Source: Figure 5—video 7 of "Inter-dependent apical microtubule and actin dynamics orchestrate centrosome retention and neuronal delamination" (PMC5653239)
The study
The authors film living slices of embryonic chick spinal cord to study how newborn neurons detach from the apical (ventricular) surface of the neuroepithelium, and what microtubules, actin and the centrosome do in this.

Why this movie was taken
It is the genetic test of microtubule involvement, alongside drug treatments. Chick neural tubes were electroporated with Stathmin-GFP, which binds free tubulin and so is used to reduce the tubulin available for microtubule growth, and with pCIG-Neurog2, which promotes neuronal differentiation. Both are green: Stathmin-GFP marks the cytoplasm, the Neurog2 construct the nucleus. A separate movie shows cells with GFP alone as control. Single panel, wide-field, maximum intensity projections of deconvolved images, one every 10 min; printed clock from 0 to 620 min. No scale bar is visible in the two frames seen, and they do not label the apical side or the cell of interest. Identification rests on file name and caption.

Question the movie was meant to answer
How does a Neurog2-expressing cell, and its contact with the apical surface, behave over time when Stathmin-GFP is expressed?

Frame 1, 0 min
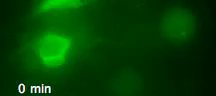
The system is the embryonic chick neuroepithelium, where elongated cells span from the ventricle to the basal side and adhere to one another near their apical ends through N-cadherin junctions backed by an actin-myosin ring. From other work, a newborn neuron moves its cell body basally, keeps a thin apical process for a while, then constricts and sheds that tip, leaving its ciliary membrane behind. Microtubules run along the process and are organised partly by the apical centrosome.

Here Neurog2 pushes cells toward neuronal fate while Stathmin-GFP ties up tubulin dimers, so the test is whether a cell short of polymerisable tubulin can still shape, hold and release its apical contact. The movie reports cell shape, not the microtubules themselves.

At the start, one strongly expressing cell is compact and blunt-ended. Its rounded, slightly dimmer interior is probably the nucleus, ringed by Stathmin-GFP-rich cytoplasm that thickens at the blunt end. It shows no thick process, though its glare could hide a very thin one.

Far from it, near the edge of the labelled tissue, a weaker-expressing cell is a smooth sphere, rounder and larger in outline than the bright cell. That is the look of a neuroepithelial cell in mitosis, which from other work happens at the apical surface, so this side is a candidate ventricular side. A hair-thin line between the two cells could be the round cell's basal process or a process of the bright cell. A second, dimmer round body lies lower down, and another bright cell lies nearby. Attachment cannot yet be judged.

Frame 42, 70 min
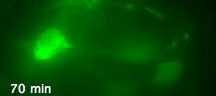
The faint round cell near the tissue edge divides, the main event of this interval. It stays spherical until 20 min with a hair-thin process that shifts along with it, then bulges into two lobes at 30–40 min, one of them drawn out along that process. By 70 min two bodies of almost equal size, each a little under half the mother's outline, lie side by side: an elongated one moving toward the bright cell and a compact one left near the edge. This is best read as a division with one daughter's soma already leaving. Neuroepithelial cells divide at the ventricle, so the apical surface is probably on the edge side and the thin process probably ran basally. Completing division suggests that a weak expresser still has enough tubulin for a spindle. A bright spot at the division site remains there, and a beaded thread from the elongated daughter points to it.

The brightest cell keeps remodelling its cortex without moving far. Its corners extend and withdraw within 10–20 min, a Stathmin-GFP-rich lobe forms on one side by 40 min, and by 70 min a short spike points toward the daughters. Actin and myosin probably drive this, with or without a tubulin shortage: zebrafish spinal neurons normally make short, transient protrusions before axon outgrowth (PMC9638849).

Beyond it, a second fibre appears as bright beads from 20–30 min and becomes a beaded strand toward the other bright cell by 70 min.

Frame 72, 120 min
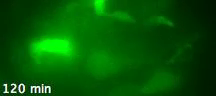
The elongated daughter of the early division sends its soma away from the division site, nearly one mother-cell diameter between 80 and 120 min. It trails a taper that lines up with a beaded thread running back to the bright spot where the mother divided. This fits a soma moving basally while its apical end stays behind. By 120 min the soma rounds up as the link to the thread fades, probably because cytoplasm has drawn into the soma; renewed mitosis this soon is unlikely. The thread's outer part persists, so its loss of brightness is not evidence of release. The sister stays near the edge.

The brightest cell gives up its spike and flattens into a blunt slab, so it reshapes strongly but still sends out no thick process. The spike persists at 80 min, folds into the cell's arched edge by 90 min, and by 100 min the whole cell is a curved band over a dimmer rounded region, straightening by 120 min with a short foot at one end. Cortical actomyosin and packing against a neighbour probably drive this; an out-of-focus part of the same cell could also be the dim region. No apical tip can be seen narrowing or being shed.

Near the other bright cell, a thin strand is nearly continuous at 90 min, then swells into two segments, perhaps cytoplasm pooling along a process.

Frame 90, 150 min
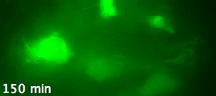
The brightest cell re-expands, so its slab shape was transient rather than a step toward detachment. By 130 min it is a deep block with two short prongs on the side away from the fainter cells. By 150 min it is domed with a small bump, and its frayed side still bears thin spikes. Cortical actomyosin contraction with local actin protrusion would fit this speed; rotation or movement in depth could also alter the projected outline. It still has no long process.

The strand beside the other bright cell changes more tellingly: its near swelling thins while the far one gathers into a triangle by 130 min, then a bright compact body at 140 min with only a faint link back. At 150 min the link is undetectable, while the far tail keeps its tip in nearly the same place, perhaps anchored. Cytoplasm probably flowed along the process before it thinned or broke. Abscission is possible, but without a junction marker, a separate small cell rounding up fits too.

Where the early cell divided, the single beaded thread now resolves into two fine strands with separate ends at the tissue edge, one of them holding the bright spot. They could be two cells' apical processes, perhaps those of the two daughters, or one process with a branched endfoot.

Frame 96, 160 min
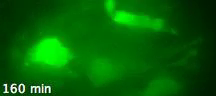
The upper bright cell and the compact body beyond it are now joined again by a thick, Stathmin-GFP-filled segment, while a narrow neck leads back to the cell. Cytoplasm, or possibly the soma itself, has probably moved into an existing process, widening it within one 10 min interval. Actomyosin squeezing from behind could drive this. The far tail keeps its tip nearly in place relative to the faint fibres beside it, consistent with anchorage there. The tip points to the side where the early cell divided, so it is probably the apical end of this cell, but it stops short of the other fibre ends and may lie below the surface. A second cell moving into the plane or lying over the process could give the same outline.

I correct the 150 min reading: abscission now looks unlikely, and the gap may have been only a very thin link, or partly a compression effect given its straight-cut edges.

The brightest cell compacts into a smoother dome as its side spikes mostly withdraw, leaving a small bright point near one corner, perhaps a retraction remnant. It still builds no lasting process.

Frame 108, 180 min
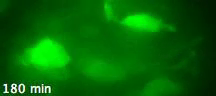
The upper cell is probably moving its soma along its own process. At 160 min it has a bright mass next to the neck and a dimmer segment ahead. By 170 min these merge into one tapered body, and by 180 min that body is a compact spindle farther from the neck. The process behind it thins to a faint link, while the leading tail shortens and thickens with its tip nearly in place. Actomyosin contraction behind the nucleus could push it toward an anchored tip even with little polymerisable tubulin, though cytoplasmic flow alone could look similar. The tip points toward the side where the early cell divided, so this shift is probably apical, but no junction marker proves it, and no tip is shed.

I correct the earlier notes: the "compact body" is probably this cell's soma, and the piece behind the neck its process, rather than a separate cell.

The brightest cell extends a fine spike at 170 min and loses it by 180 min, still without a lasting process. Its faint neighbour spreads from rounded to elongated as a single body, compatible with re-elongation; division is not evident.

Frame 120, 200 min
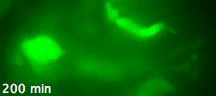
The upper cell abruptly redistributes its cytoplasm: its spindle-shaped body barely changes until 190 min, then by 200 min is a thin, bowed band. The narrow link behind it has refilled, so body and rear process now form one nearly continuous strand, while the far tip holds its place on a thinner tail. Fixed ends with a displaced middle suggest a tethered cell pushed sideways, perhaps by an unlabelled neighbour rounding up in its concavity. Too few microtubules might also leave the process easy to bend, but a change in focus or actomyosin contraction could contribute.

I correct the 180 min reading: steady soma movement toward the anchored tip is now less likely, since the band looks thin for a nucleus and the swelling may have been reversible cytoplasmic pooling.

The brightest cell rounds its peak into a broad oval, still with no lasting process, and its faint neighbour elongates and dims. No tip is visibly shed.

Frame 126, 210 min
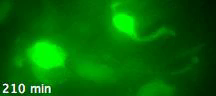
The upper cell gathers its cytoplasm, probably with its nucleus, into a compact soma near the rear of the former band, away from the anchored tip. Within one 10 min interval the thick band is replaced by an ovoid body that tapers into a thin, wavy process, while a short hooked process remains behind it. The far tip stays nearly in place and the process keeps much of its earlier bend, so the cell still looks tethered at that end. Actomyosin contraction probably drives this rapid flow or soma shift, and scarce polymerisable tubulin may leave the process slack, though microtubules are not seen. With the tip on the side where the early cell divided, this resembles a neuron retreating basally while still held, although the orientation is inferred and not marked.

I correct the 180 min reading: soma displacement is not steadily toward the tip and can reverse.

The brightest cell becomes rounder and still builds no long process; rounding before mitosis is possible, but no division is visible.

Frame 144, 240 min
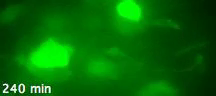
The upper cell empties and straightens its tethered process as its soma shifts away. Until 230 min the soma stays a tapered ovoid while the process thins and loses much of its bend. By 240 min the soma is rounder and displaced, and the process is a faint, nearly straight strand whose link to the soma is barely detectable. The distal tip persists, moving only slightly, so slack was probably taken up by traction or process shortening as cytoplasm drained back. That would fit a retreating neuron still attached; breakage is possible, but no separated tip is evident.

A weakly labelled thread below it becomes visible and by 240 min forms a small swelling with a tail running the same way as the upper cell's process. Nearer the edge, the bright spot left at the early division site is now a compact bulb on the end of a fine thread, beside an oblique fibre end. All these tails run toward the same side, which supports that side as apical.

The brightest cell flattens by 230 min, then becomes angular with short points. This weakens the mitotic-rounding idea from 210 min; restless cortical actomyosin fits better. Its faint neighbour, probably the daughter that migrated earlier, shortens into a rounder body.

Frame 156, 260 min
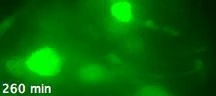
The upper cell's soma keeps withdrawing from its tethered process, and its cytoplasm breaks into separate swellings rather than draining smoothly. At 250 min a bright stump pushes from the soma into the process. By 260 min the soma has rounded up farther back, leaving a bead midway along the strand and a beaded distal piece whose tip holds nearly in place. The refilling suggests the process was still continuous at 240 min, arguing against breakage then. Beading could follow from too few microtubules, as in other neurites that lose them, or from local actomyosin constriction. No tip is visibly shed.

Several other somata also shift away from the thin fibre ends, so part of this retreat may be tissue deformation rather than the cell's own migration.

The brightest cell loses its points and sharp corner and rounds up. Since earlier rounding reversed, cortical contraction is as likely as mitotic entry. A fainter body becomes distinct beside it, probably a neighbour being uncovered or coming into focus; no division is visible.

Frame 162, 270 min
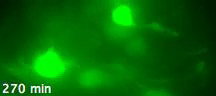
The upper cell stops withdrawing and stays tethered, while the cytoplasm in its process redistributes toward the tip. The bead midway along the strand shifts distally and merges with the outer piece into one spindle-shaped swelling, and the tip itself hardly moves. The soma now tapers at one corner into a hair-thin link toward that swelling. This supports a continuous process and shows the beading was reversible, so it was not progressive fragmentation. Local actomyosin squeezing could push cytoplasm along a thin tube even with little polymerisable tubulin, though the movie shows neither actin nor microtubules. No tip is shed.

The brightest cell contracts into a smaller, rounder body with a short point at its crown and a faint lateral extension toward its neighbour, which could instead belong to a cell behind it. Mitotic rounding remains possible, but no division is visible. Several somata shift the same way as the upper soma, so tissue drift probably contributes to these displacements.

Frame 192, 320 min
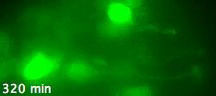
The upper cell stays tethered while its process drains and partly refills, so thinning alone still does not mean release. The swelling left at 270 min fades by 300 min, and at 310 min the soma draws out a corner toward a fine process. By 320 min the soma is round again, with a faint swelling and a brighter bead at the tip, which has barely moved. Actomyosin probably drives this flow; loss of continuity between soma and process cannot be excluded.

Below it, a long thread becomes clearer from 290 min, running from the persistent bulb back toward the brightest cell's faint neighbour. That neighbour is probably the daughter of the early division and the bulb marks the division site, so this may be a newborn cell still tied to the apical surface about four hours after division. The thread is too faint near the soma to prove continuity. The neighbour's soma shifts away about twice as far as the bulb, whereas the upper soma and its tip drift together, so soma retreat here belongs mainly to the neighbour.

The brightest cell loses its round shape, becoming a slanted oval and extending a corner at 310 min that largely withdraws by 320 min. With no division seen, mitotic rounding is now unlikely.

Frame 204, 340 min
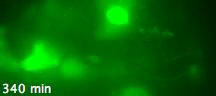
The tethered upper cell makes no further net retreat, because its soma, process tip and the lower thread's bulb all shift back by a similar small amount, which looks like tissue drift. Its process still carries a thin, patchy strand at 330 min, then resolves into small, spaced beads by 340 min. Local constriction, or a process short of microtubules, could produce this beading, but earlier beading reversed. The persisting tip is not evidence of release, and continuity with the soma cannot be confirmed.

The faint neighbour and the small swelling ahead of it move farther than the drift, away from the fibre ends, consistent with somata retreating relative to held ends.

The brightest cell broadens by 330 min, then by 340 min raises a blunt lobe from a flattened base. A faint arm appears on the side away from the fibre ends, perhaps a new process or an underlying cell. Actin-driven protrusion, as in a multipolar neuron, would fit; the arm's persistence will test this.

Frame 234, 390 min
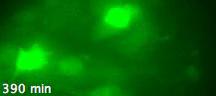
The upper cell stays tethered, and its process proves continuous. The beads of 340 min merge into a curved strand by 350 min, and at 370 min a hair-thin thread runs from a corner of the soma to the tip, which has barely moved. This answers the continuity doubt: the beading was reversible pooling of cytoplasm, probably driven by local contraction. By 390 min only a faint distal piece remains, but the lower thread and its bulb also dim, so focus or bleaching may contribute and release cannot be inferred. The soma broadens and gains a dim shoulder from 360 min, either a new lobe or a neighbour.

The brightest cell sharpens its lobe into a point that lasts until 370 min, then draws it in and becomes a block with two short horns and a fine filament at its base by 390 min. Actin-based protrusions still fail to become a lasting process here, consistent with scarce polymerisable tubulin.

I correct the 340 min reading: the faint arm separates into a distinct body by 360 min, so it was probably another cell.

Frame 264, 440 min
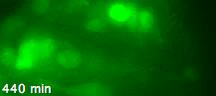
A second labelled body resolves beside the upper soma, on its tip side, and it may be the real owner of the tethered process. From the dim shoulder of 390 min, it becomes a bilobed mass by 400 min, arches around the rounding soma, then compacts by 420 min with a curved thread running from it toward the tip. By 440 min it lies farther toward the tip as a bright oval, with a dim bridge back to the soma. It could be a neighbouring cell or daughter, or cytoplasm pooled in the soma's own process; no division was seen. The tip stays near its old position until 420 min, then becomes hard to resolve, so release is not shown.

I correct the 390 min reading: the thread's continuity with the bright soma is now uncertain.

The brightest cell stands up as a column, leans, then pushes a broad, dimmer lobe toward the fibre-end side by 440 min while its opposite lower corner stays fairly steady. Actomyosin reshaping fits; an overlapping neighbour could mimic the lobe. Its faint neighbour rounds.

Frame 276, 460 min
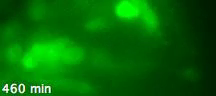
The brightest cell shifts its contents toward the fibre ends, turning its column into an elongated body along that axis. By 450 min Stathmin-GFP fills the forward lobe, which arches away from the bright rear foot. By 460 min the foot is a small knob and the front meets the faint neighbour, so their boundary is lost. Actomyosin contraction at the rear could drive cytoplasm, perhaps with the nucleus, forward, though overlap with the neighbour exaggerates the length. The persistent foot supports one cell reshaping rather than only an overlapping neighbour at 440 min. Whether this becomes a lasting process needs later frames.

Beside the upper soma, the second body changes from an oval into an arched band that tapers toward the fibre ends, with a faint point just ahead. This strengthens its claim to the tethered process, although its bridge to the soma still allows a single bent cell. The lower bulb barely moves, so it may still be anchored, and no tip is visibly shed.

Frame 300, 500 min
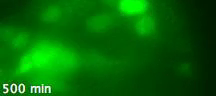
The brightest cell reverses its forward shift, so the elongated body of 460 min was another temporary redistribution and not a lasting process. Its neck to the rear foot narrows by 470 min, and Stathmin-GFP refills the foot by 480 min. By 500 min the front has drawn back, and most of the cytoplasm sits in a broad dome whose foot is now a tapered corner. Actomyosin contraction against a held rear could drive this back-and-forth flow; scarce polymerisable tubulin may leave neither shape stabilised, though changing overlap with the neighbour contributes.

The second body beside the upper soma shortens from a band into a dimmer, rounded body but stays pressed against the soma throughout, with no clear gap between them. A neighbouring cell lying against it and one bent cell therefore both remain possible. The taper toward the fibre ends fades, and the tip that had stayed visible until 460 min is no longer resolved. No detached fragment is left in its place, so the process was withdrawn, thinned below detection or left the focal depth; release is not shown.

The lower bulb persists and shifts only slightly, which fits a held end riding on small tissue movements.

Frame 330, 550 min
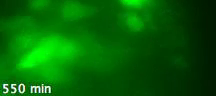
The brightest cell redistributes Stathmin-GFP-rich cytoplasm into its rear, turning its dome into a slanted wedge. The rear taper lengthens and fills by 520 min, carries a faint thin tip at 530 min, then shortens slightly but keeps its wedge shape to 550 min. Actomyosin contraction or actin-led extension could drive this. The taper has outlasted most earlier spikes, but it is broad and short rather than a stabilised process.

A fainter cell between the two bright ones gives a clear sign of migration. Its soma moves away from the fibre ends about three times as far as the bulb shifts, and from 530 min it trails a taper toward those ends. This fits basal soma translocation with the ends on the apical side, with actomyosin a plausible motor.

The second body beside the upper soma separates from it at 530–540 min, leaving a visible dark gap. This favours a neighbouring cell over one bent cell, although a very thin link could escape detection.

The lower bulb keeps shifting toward the somata and loses about 40% of its contrast but remains visible, and a dim second end beside it shifts the same way. Tissue movement explains the shared shift. With no tip seen separating, bleaching, focus or thinning are more likely than release.

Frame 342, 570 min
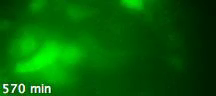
The brightest cell bends around a neighbour. By 560 min its straight wedge is a curved band with a longer, narrower rear arm, cupping a faint round body that becomes clearly outlined by 570 min. A neighbour rounding up or moving into the plane could press the cell into this shape, and a cell short of stable microtubules might yield easily, though its own actomyosin contraction would also fit. The rear arm is holding, but it remains short and thick.

The second body beside the upper soma vanishes within 10 min without visible fragments, while the soma, now partly cut off by the edge of the field, keeps its place and points a corner toward the fibre ends by 570 min. The body may have left the imaged depth or drained into the soma or a thin process. The last option reopens the single-cell reading that the gap at 530–550 min disfavoured.

The lower bulb fades no further and stays single, so its loss of brightness by 550 min was not followed by any visible splitting or shedding. The fainter migrating cell stops retreating and dims.

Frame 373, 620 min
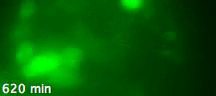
The brightest cell retracts its rear arm, the last candidate for a lasting process. The curved band straightens into a wedge by 580–590 min, then the taper shortens until the cytoplasm forms a compact oval at 620 min. Actomyosin contraction with too little polymerisable tubulin to support the arm would fit, though microtubules are not seen.

The faint round neighbour first crowds against this cell, separates by 590 min and moves away until 610 min. A similar body touches the cell at 620 min, either the same cell returning or another coming into focus. The band's early straightening partly supports neighbour pressure as the cause of its bend.

The upper soma withdraws its corner and rounds up. Two fibre ends persist, the upper sharpening into a clear bulb and the lower becoming a thin streak; their similar sideways shift suggests tissue movement. The upper end continues the faint end that lay beside the lower bulb, so it is not the upper bright cell's tip. The lower one continues the bulb from the early division site, whose cell is probably a migrating daughter. Neither end splits or sheds a piece, compatible with impaired delamination, but faint cell-to-end continuity and the lack of a junction marker mean this movie alone cannot establish prolonged attachment; the GFP control is needed.

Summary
In the chick neuroepithelium, a newborn neuron withdraws its soma basally while a thin process holds the apical junctions, then normally sheds that tip (PMC7252506, PMC7892903). Here Neurog2 promotes neuronal fate while Stathmin-GFP limits free tubulin. The movie reports cell shape; it shows neither microtubules nor junctions.

A weakly labelled round cell divided near the tissue edge at 30–70 min, which marks that side as probably apical. One daughter's soma moved away by nearly two mother-cell diameters over about six hours. A bright spot at the division site, later a bulb with a thread leading toward that daughter, stayed until 620 min.

The upper cell carried a process whose tip shifted by only about a third of a mother-cell diameter between 150 and 420 min while its cytoplasm moved: spindle-shaped at 180 min, compact soma at 210 min, beaded at 260 min, and rejoined by a thread at 370 min. After 390 min a second body confused ownership of that process, and its tip was last seen at 460 min.

The brightest cell remodelled throughout without building a lasting thick process. It flattened by 120 min, rounded at 270 min, shifted its contents toward the fibre ends at 440–460 min, reversed by 500 min, and withdrew its last rear arm by 620 min. Actomyosin probably drove this.

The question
The movie answers partly. The bulb at the division site stayed a single end for the whole 620 min and the upper cell kept its tip for hours, with no visible shedding. In the GFP-only control the apical bulb splits in two at 280–290 min, the inner piece recoiling toward the soma while the outer stays. In the vehicle control a process parts from its tip at about 220–240 min and recoils. No such split-and-recoil is seen here, which fits delayed or failed release when tubulin is limited. In the nocodazole movie one cell also keeps its process and tip for 240 min.

The limits are real. The bulb's link to the daughter is very faint, the upper cell's tip disappears without a visible remnant, and the upper end seen at 620 min is not that cell's tip but the faint end beside the bulb. A few cells per movie, starting at unknown stages, cannot show that Stathmin caused the persistence; scoring many cells in both conditions is needed.

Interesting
1. The tethered process beaded and recovered repeatedly (260–270 and 340–370 min). Cytoplasm may be pumped through a tube with few microtubules, so thinning need not precede abscission. Confidence is moderate, because focus may contribute. Test: membrane and microtubule markers with faster volumetric imaging, with and without a myosin II inhibitor.

2. The brightest cell made spikes and lobes that did not last. Actin may start protrusions that microtubules cannot stabilise. Confidence in the behaviour is high, but in the cause low: zebrafish spinal neurons that have already detached normally make short transient protrusions before axon outgrowth, and nascent axons can form without microtubules though less stably (PMC9638849). Neighbour pressure is another option. Test: LifeAct and EB3 imaging, Neurog2-only controls, and a Stathmin mutant that cannot bind tubulin.

3. A weak expresser divided into two near-equal cells, so its spindle still worked, yet the bulb at its division site never visibly released. Mitosis may tolerate a tubulin shortage that abscission does not, or low expression may affect neither. Confidence is high for the division and low for the contrast, because the bulb's owner is uncertain. Test: a histone reporter and ZO-1, comparing division and release with Stathmin level.

